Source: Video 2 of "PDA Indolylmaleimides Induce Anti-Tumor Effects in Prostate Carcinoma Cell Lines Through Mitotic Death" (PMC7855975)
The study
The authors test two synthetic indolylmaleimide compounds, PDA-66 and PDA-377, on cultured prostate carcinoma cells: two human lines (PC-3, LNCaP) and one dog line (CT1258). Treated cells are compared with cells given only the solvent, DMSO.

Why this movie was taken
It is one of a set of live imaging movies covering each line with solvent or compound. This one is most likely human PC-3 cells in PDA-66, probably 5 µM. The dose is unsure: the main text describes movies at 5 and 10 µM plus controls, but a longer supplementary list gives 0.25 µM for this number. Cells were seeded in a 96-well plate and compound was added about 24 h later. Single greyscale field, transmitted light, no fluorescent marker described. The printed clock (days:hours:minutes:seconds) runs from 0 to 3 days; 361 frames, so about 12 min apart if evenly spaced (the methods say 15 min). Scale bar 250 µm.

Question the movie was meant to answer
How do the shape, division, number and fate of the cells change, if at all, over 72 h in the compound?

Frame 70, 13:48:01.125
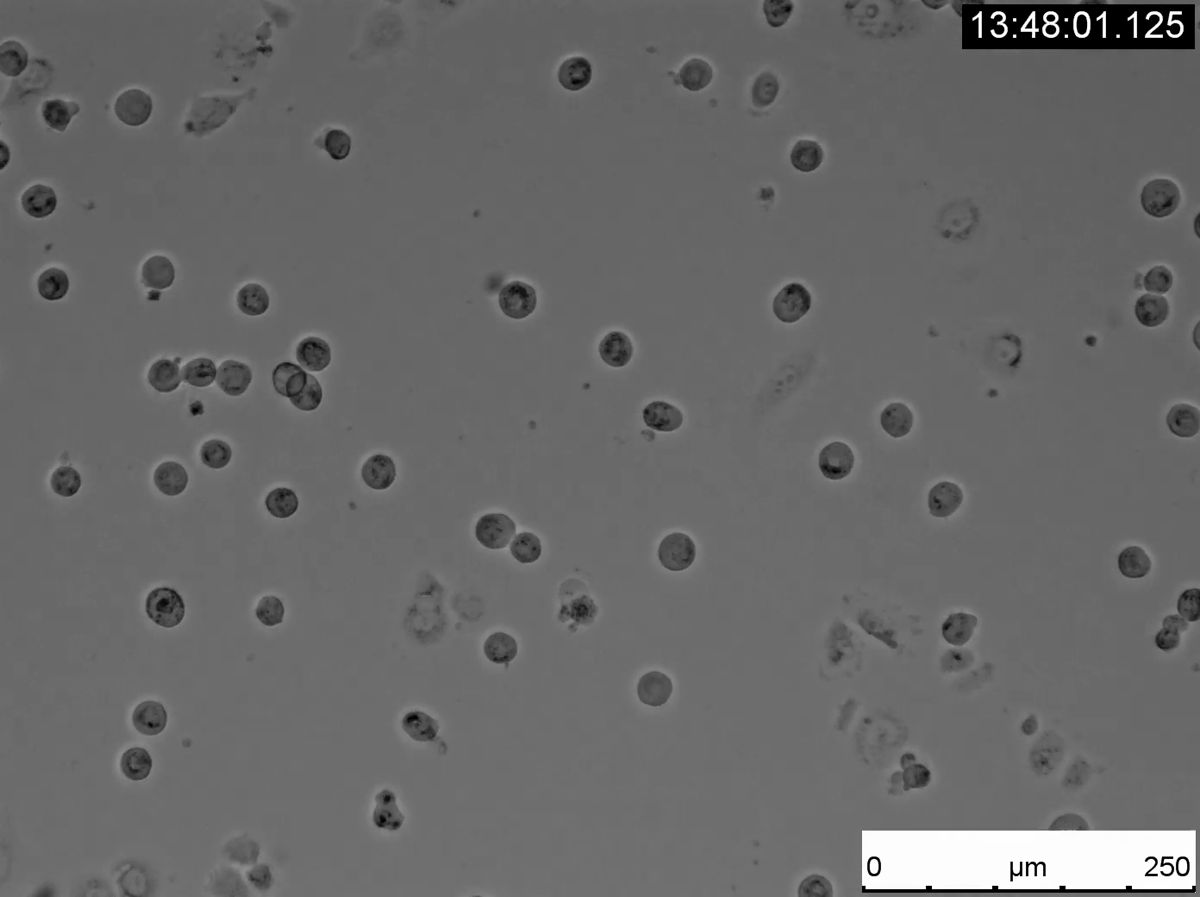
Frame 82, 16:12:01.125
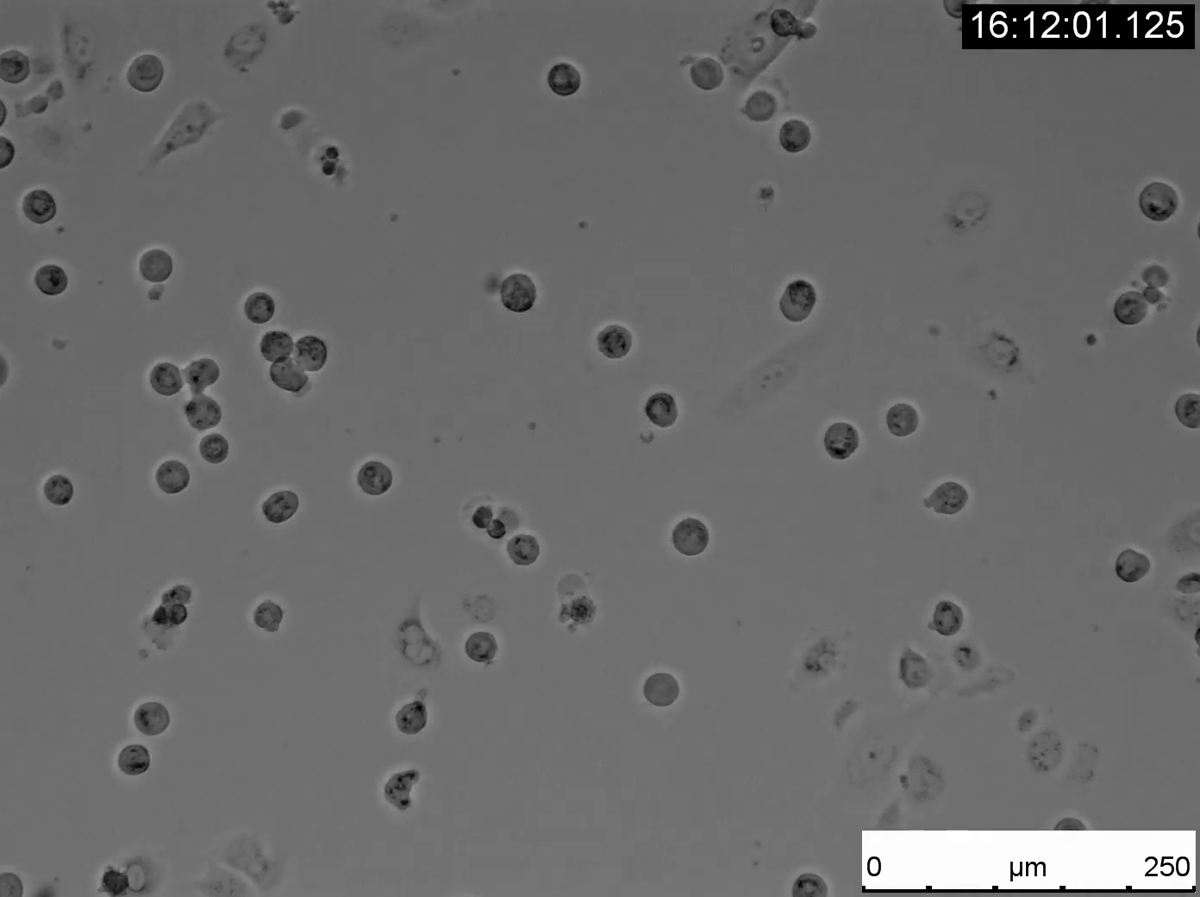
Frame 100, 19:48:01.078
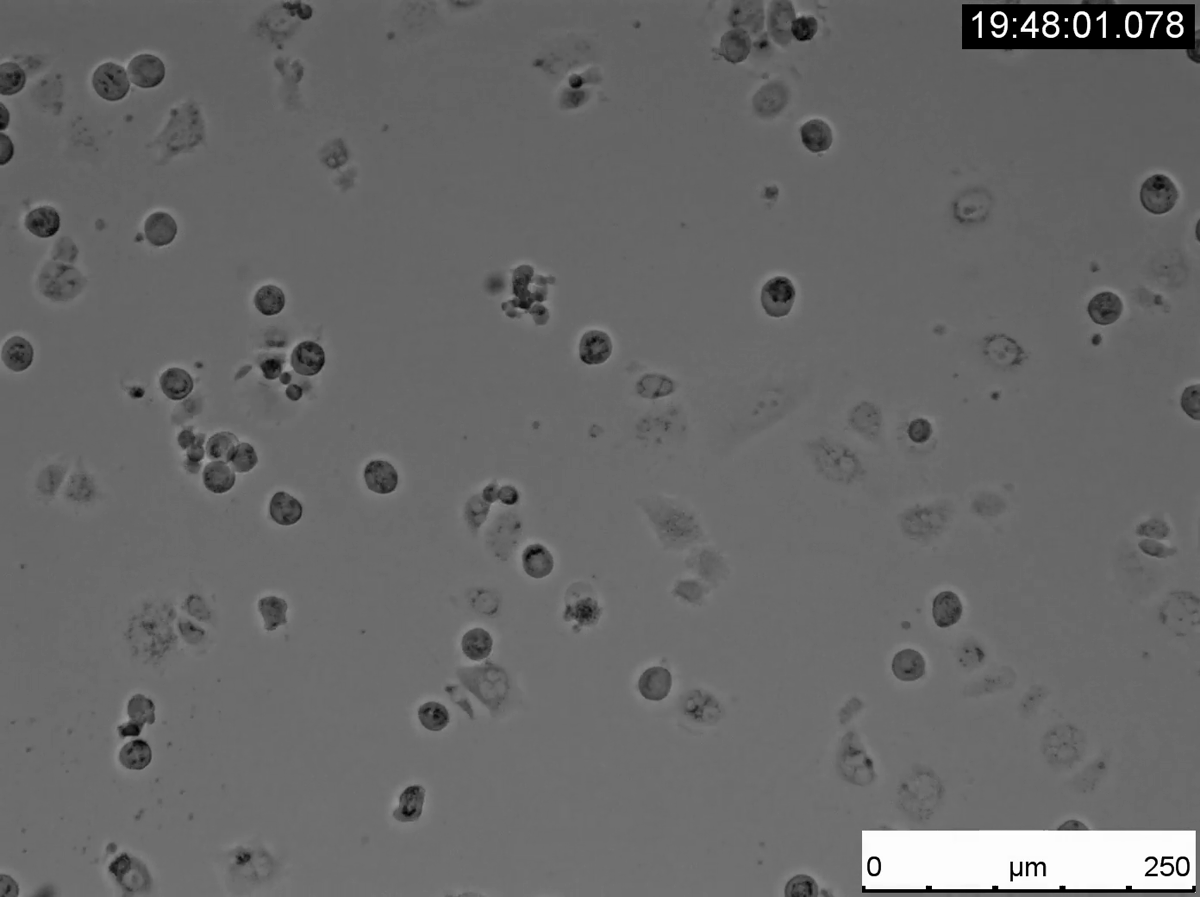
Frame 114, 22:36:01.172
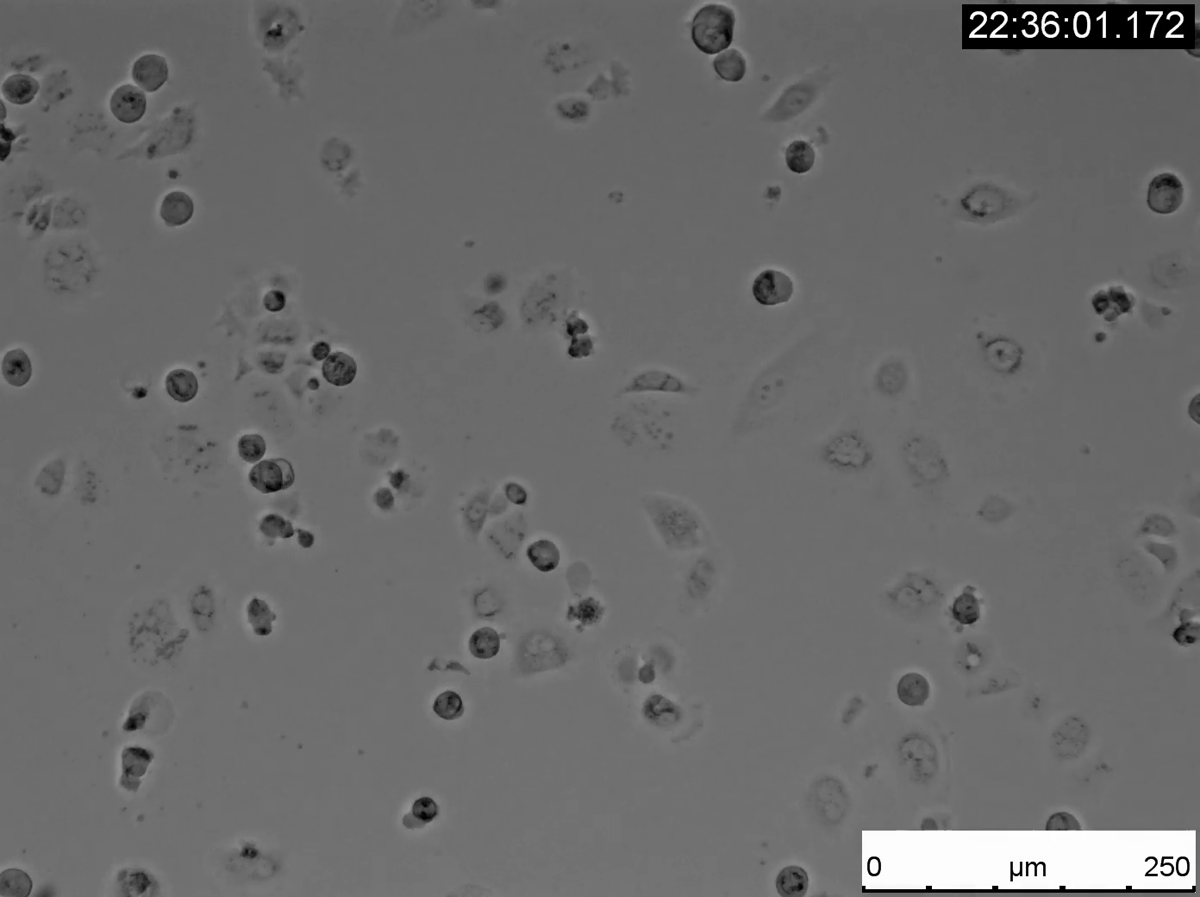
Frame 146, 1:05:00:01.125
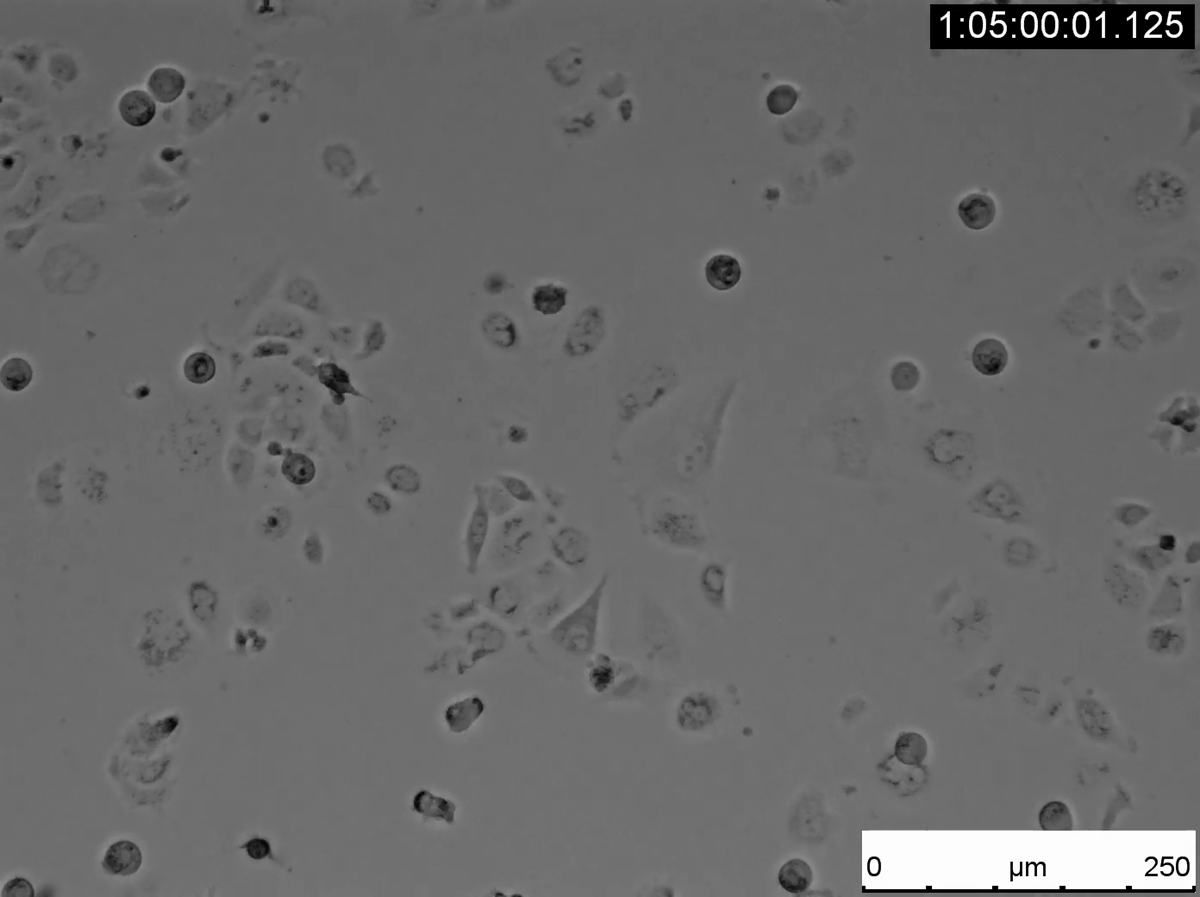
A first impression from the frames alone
Bar-like plates form, hold and then collapse without anaphase. Seen: one sphere shows a dense bar from 15:00 to 15:36 and is several unequal bodies at 15:48. Another rounds, forms a bar by 1:00:36, holds it about an hour and loses it while staying round. Known: metaphase delay in other human cells can cause cohesion fatigue, and microtubule drugs can create extra poles. Inference: spindles here are good enough to congress chromosomes, so the block lies between alignment and anaphase, or the plate decays. That differs from simple microtubule depolymerisation. The bar is identified only by transmitted-light contrast.

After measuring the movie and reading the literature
Black bars in drug-arrested cells: probably not chromosomes
Two rounded cancer cells in the drug do show a short-lived black bar, but in both it is far darker and usually thicker than the chromosome plates of nine untreated dividing cells, and a similar bar sits beside the nucleus of a non-dividing cell, so without a DNA stain it cannot be read as chromosomes lining up and then falling apart.

No movie in this set has a DNA, spindle or organelle label, so what the bars are made of cannot be tested directly. What can be tested is whether they look like real plates under the same microscope. They do not.

Bars exist in both named cells. In cell A, black clumps wander for about nine hours after rounding, gather into a bar at frames 75-79, and the cell is cut into several unequal bodies at frame 80, which respread. Bar, then irregular division: the claim of collapse without anaphase fails here. Cell B rounds at frames 120-122, shows a bar at 124-126, then a block, then scattered clumps, and stays round until a lobed exit at 203. Its order fits the first reader's account, in one cell of two.

The DMSO movie supplies 59 clean two-way divisions; the same detector finds none in the drug. Nine measured DMSO plates are faint lines about 3 µm thick that remove 6-19% of background light; the bars in A and B remove 56-70% and are nearly opaque. The nine were chosen because visible, but in 50 unselected DMSO cells about to divide no dark patch exceeded 71 px, against 150-256 px in A and B. Widths overlap; darkness does not.

The black material looks cytoplasmic. Cell A has near-black clumps outside its nucleus before rounding; in cell B a perinuclear arc leads through clumps to the bar. The only other sustained bar belongs to a spread cell, as a crescent against a clear nucleus. Against this, near-black area rises on rounding, two- to threefold in A and from almost none in B, as condensing chromosomes would also do; and A's bar sits at an equator just before cleavage. Bars are absent from DMSO and never sustained in Video_3.

I conclude that these two bars are probably clumped cytoplasmic material (about 78%). Chromosomes hidden among it remain possible. The further inference, that spindles congress chromosomes and the block lies after alignment, is unsupported: 96 drug snapshots showed no unambiguous thin plate by eye, which is weak evidence and not a measurement.

The paper describes arrest, slippage, unequal daughters and multinucleation. Figure 2E-J is this field at matching times, fixing the dose at 5 µM by its legend. The nearest paper opened, on indole tubulin inhibitors, already shows delayed, multipolar exit with re-fusing products. Little is new; the lesson is to calibrate against control plates.

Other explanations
1. Real plates, then cohesion fatigue (first reader). FOR: cell B's order of bar, block, scatter, long arrest and abnormal exit; dark area rises on rounding. AGAINST: contrast 3-10x that of 9 DMSO plates; arc-to-bar continuity; cell A runs the other way (clumps first, bar last, cleavage). About 8% for B, 3% for A. Needed test, DNA label plus single-chromatid staining: cannot be run.
2. Real plate hidden among organelles packed at the equator. FOR: A's geometry and prompt cleavage. AGAINST: spindles normally exclude membranes; dark granules sit at edge or poles in 2 DMSO cells. About 12% for A. Untestable here.
3. Rotation: a ring or cap of dark material seen edge-on. FOR: B's bar-to-C-shape change; rings around clear centres are common in the drug gallery. Compatible with the lead and counted in it; untestable in one focal plane.
4. Focus or compression artefact. AGAINST: bars last 3-5 frames, no duplicated frames or brightness jumps. Under 3%.
5. Pyknotic chromatin of dying cells. AGAINST: both cells respread. Under 5%.

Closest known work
NEAREST: PMC5386718 (opened): indole tubulin inhibitors in HeLa with H2B/tubulin; prolonged prometaphase delay, multipolar alignment, blebbing, unequal products that re-adhere and fuse. Same overall sequence as cell A, with labelled DNA. What is left as new: nothing but an unlabelled black bar in 2 cells.
PMC7855975 (source, opened): same cells; arrest, slippage, unequal daughters; no plate claim.
PMC3149067 (opened): extended metaphase arrest gives chromosome scattering by uncoordinated cohesion loss, long mitosis, then death or exit. Like cell B's sequence, but with labelled, fully aligned chromosomes; suppressing microtubule dynamics reduces scattering.
PMC8657032 (opened): TH588 and low-dose nocodazole impair congression, so partial spindles under microtubule drugs are known.
PMC9066052 (opened): organelles lie outside the spindle exclusion zone and can ensheath misaligned chromosomes; no bars.
PMC6258763 (not opened, abstract only): lipid droplets rise in cells arrested by antimitotics; a candidate for the dark material.
PMC10602348 (not opened, abstract only): microtubule poisons cause multipolar spindles.

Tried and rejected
A loose bar detector (189 of 6,047 frames) flagged many non-bars and was replaced by a strict one. The first width fit locked onto sphere edges and missed cell A; redone with a constrained centre. Conservation of dark area through rounding was tested and failed: it rises in both cells. A small sphere with a pale band (x~270, y~625, frames 74-76) was looked at as a possible true plate in the drug: undecided. A 96-snapshot gallery was searched by eye for faint true plates in the drug: none unambiguous, but this is not a measurement and DMSO was not scored alongside. The two-way division detector gave 0 in the drug and 59 in DMSO; it misses multi-way exits by design. A third bar-like cell (x~755, y~270) was rejected as a dark domain against a clear bleb; the strict detector still flagged it once, at frame 150.

